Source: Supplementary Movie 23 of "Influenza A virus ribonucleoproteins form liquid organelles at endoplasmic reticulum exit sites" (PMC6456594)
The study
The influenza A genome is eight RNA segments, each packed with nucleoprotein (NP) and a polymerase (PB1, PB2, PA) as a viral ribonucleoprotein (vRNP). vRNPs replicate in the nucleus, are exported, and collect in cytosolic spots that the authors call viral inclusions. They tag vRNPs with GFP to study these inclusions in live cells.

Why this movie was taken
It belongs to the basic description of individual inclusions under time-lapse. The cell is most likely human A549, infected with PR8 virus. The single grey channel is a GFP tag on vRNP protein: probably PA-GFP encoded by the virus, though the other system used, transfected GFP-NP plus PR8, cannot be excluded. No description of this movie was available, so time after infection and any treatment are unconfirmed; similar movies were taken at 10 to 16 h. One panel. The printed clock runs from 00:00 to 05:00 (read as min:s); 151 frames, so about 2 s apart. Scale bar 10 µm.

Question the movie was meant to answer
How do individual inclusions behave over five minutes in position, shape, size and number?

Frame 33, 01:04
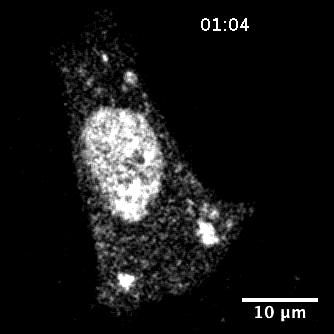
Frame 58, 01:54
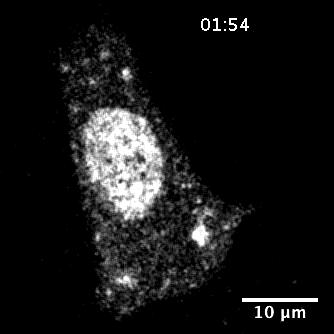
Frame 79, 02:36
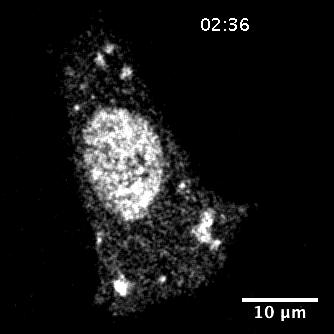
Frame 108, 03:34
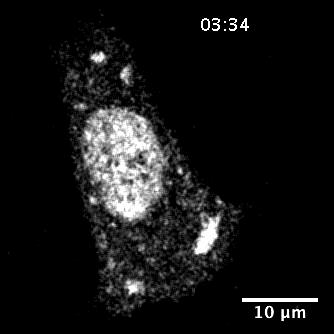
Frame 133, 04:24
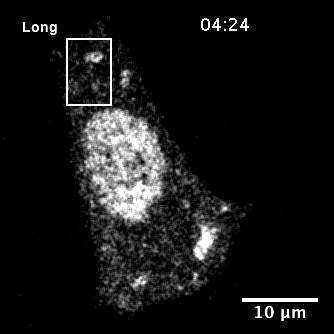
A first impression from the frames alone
One patch beside the larger inclusion switches repeatedly between diffuse haze and condensed body. Seen: a lobe loosens into faint pieces here by about 01:04 and gathers into a distinct body by about 01:18 to 01:24, which fuses. Haze lies in the same place around 01:54 to 02:16, condenses into a lobe by 02:34 and then into the rod. A dim plume reappears on this side from about 04:34 to 05:00 as the rod's signal gathers toward its other end. The kymograph also shows grey haze on this side of the bright band from about frame 55 to the mid-80s and again in the last 20 or so frames, with darker stretches around frames 40 to 50. Inference: this may be a fixed membrane territory, such as an ER patch holding Rab11 vesicles, where vRNP-bearing units alternate between loose and packed states. That differs from a simple droplet that only fuses and splits. Part of the inclusion tilting in and out of focus could give the same picture.

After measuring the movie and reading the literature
Loose viral material reappears beside one viral inclusion
In one influenza-infected cell, loose fluorescent viral material appeared three times at one end of a large viral inclusion and twice gathered into a compact lobe, but the place was not fixed and the visible signal was not conserved, so known fusion, splitting and movement in depth explain it best.

Said first: the tests that the territory idea needs came out against it or could not be run. The place was the same in only 2 of 3 episodes; the total signal was not conserved; no membrane marker or depth series exists for this cell; and the inclusion's peak is saturated, so packing itself cannot be measured.

What is seen. Influenza A ribonucleoproteins gather in inclusions that fuse, split and exchange material. Here one inclusion in one cell shows loose signal at its upper end in three episodes, frames 29-41, 53-75 and 136-151. In two it gathers into a compact lobe that joins the body. The haze lies about 70 degrees away from the pointed corner named by the reader. The third plume is about 1.3 um from the first site in the cell's frame and has not condensed when the movie ends. A fourth shed piece leaves and rejoins on the lower right.

Total signal of inclusion plus patch drops 21% in episode 2 and recovers, drops 13% in episode 3, and changes little in episode 1. Nuclear brightness and texture show no matching dip, while the lower inclusion dips briefly as episode 2 begins. Saturation would hide part of the drop rather than make one. So signal left the imaged plane or dispersed and then returned; which of these is untested. In 19 inclusions tracked in four movies, reversible dimming was detected in 12, and only 1 of the 12 kept its total while widening. Dimming without a kept total is therefore ordinary.

The source paper had marked the middle of this sequence: Supplementary Fig. 1c shows this inclusion as complex fusion with arrows in and out, and the text describes several sources and constant small flux. Its Fig. 5 places inclusions beside ER exit sites in other cells, which makes a membrane site plausible but does not show one here. Later work reports fusion and splitting on the ER, exchange over tens of seconds, and Rab11A foci merging into stalled foci. What remains new is small: recurrence at one end of one inclusion, with three episodes.

For the reader, episodes 1 and 2 nearly coincide and the direction recurs (about 2-7% by chance, computed afterwards), and episode 1 loses little signal.

Side result: one Movie 4 inclusion loosens for about 40 s with total unchanged and fine texture kept, unlike blur. It is 1 of 19 and needs 3D imaging.

Verdict: haze confirmed, two recondensations confirmed, fixed territory not supported; most likely known fusion, fission and motion in depth.

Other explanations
(a) Fixed membrane territory: about 6%. Needs the same place each time (came out against: 2 of 3) and ER, Rab11 or exit-site markers in this cell (cannot be run). For: episodes 1 and 2 within about 3 px; the paper shows inclusions next to exit sites in other cells.
(b) Loosening and repacking at constant content without a fixed site: about 15%. Needs constant total with changing peak: total came out against in episode 2 (-21%) and episode 3 (-13%), near neutral in episode 1; peak cannot be tested because of saturation. For: it occurs in 1 of 19 tracked inclusions (Movie 4).
(c) Whole-cell focus drift: about 3%. Nuclear brightness and texture are stable; detrended correlation with the lower inclusion is 0.14. Against this dismissal: the lower inclusion does dip at 52-58, as episode 2 begins.
(d) Noise, overlay or compression: about 1%. Haze persists for tens of frames in 5-frame means; the Complex box is in only 8 frames.

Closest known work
Nearest: PMC6456594 (source, opened). Same inclusion, middle of the same window, called complex fusion. Left as new: only that loose material came back to the same end 3 of 3 times in one inclusion, and one reversible loosening in Movie 4. 
PMC10695400 (opened, passages): Rab11a inclusions contact, slide, fuse and divide on the ER; no cyclic packing at a fixed patch in those passages. 
PMC10154025 (opened, passages): fusion and fission movies; photoactivated vRNP signal leaves inclusions with a half-life of about 14 s, so exchange on this timescale is expected. 
PMC6946661 (opened, passages): 3D imaging; Rab11A foci merge into or split from stalled foci, close to repeated events at one site. 
PMC5680169 (abstract only): modified ER and coated vesicles carry vRNP components.

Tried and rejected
Fixed disc as evidence of a territory: third plume misses it. Conserved total here: fails in episodes 2 and 3. Global focus drift: little support. First background region was noisy, the first overlay detectors failed, and the first lower-inclusion box missed the inclusion after it moved; replaced in checks. Angular episode counts across movies: neighbours and nuclear seeds register as haze. In a check two pairs of seeds converged on one inclusion each, so 21 seeds were counted as 19. Blur as the cause of the Movie 4 loosening: simulation does not fit.

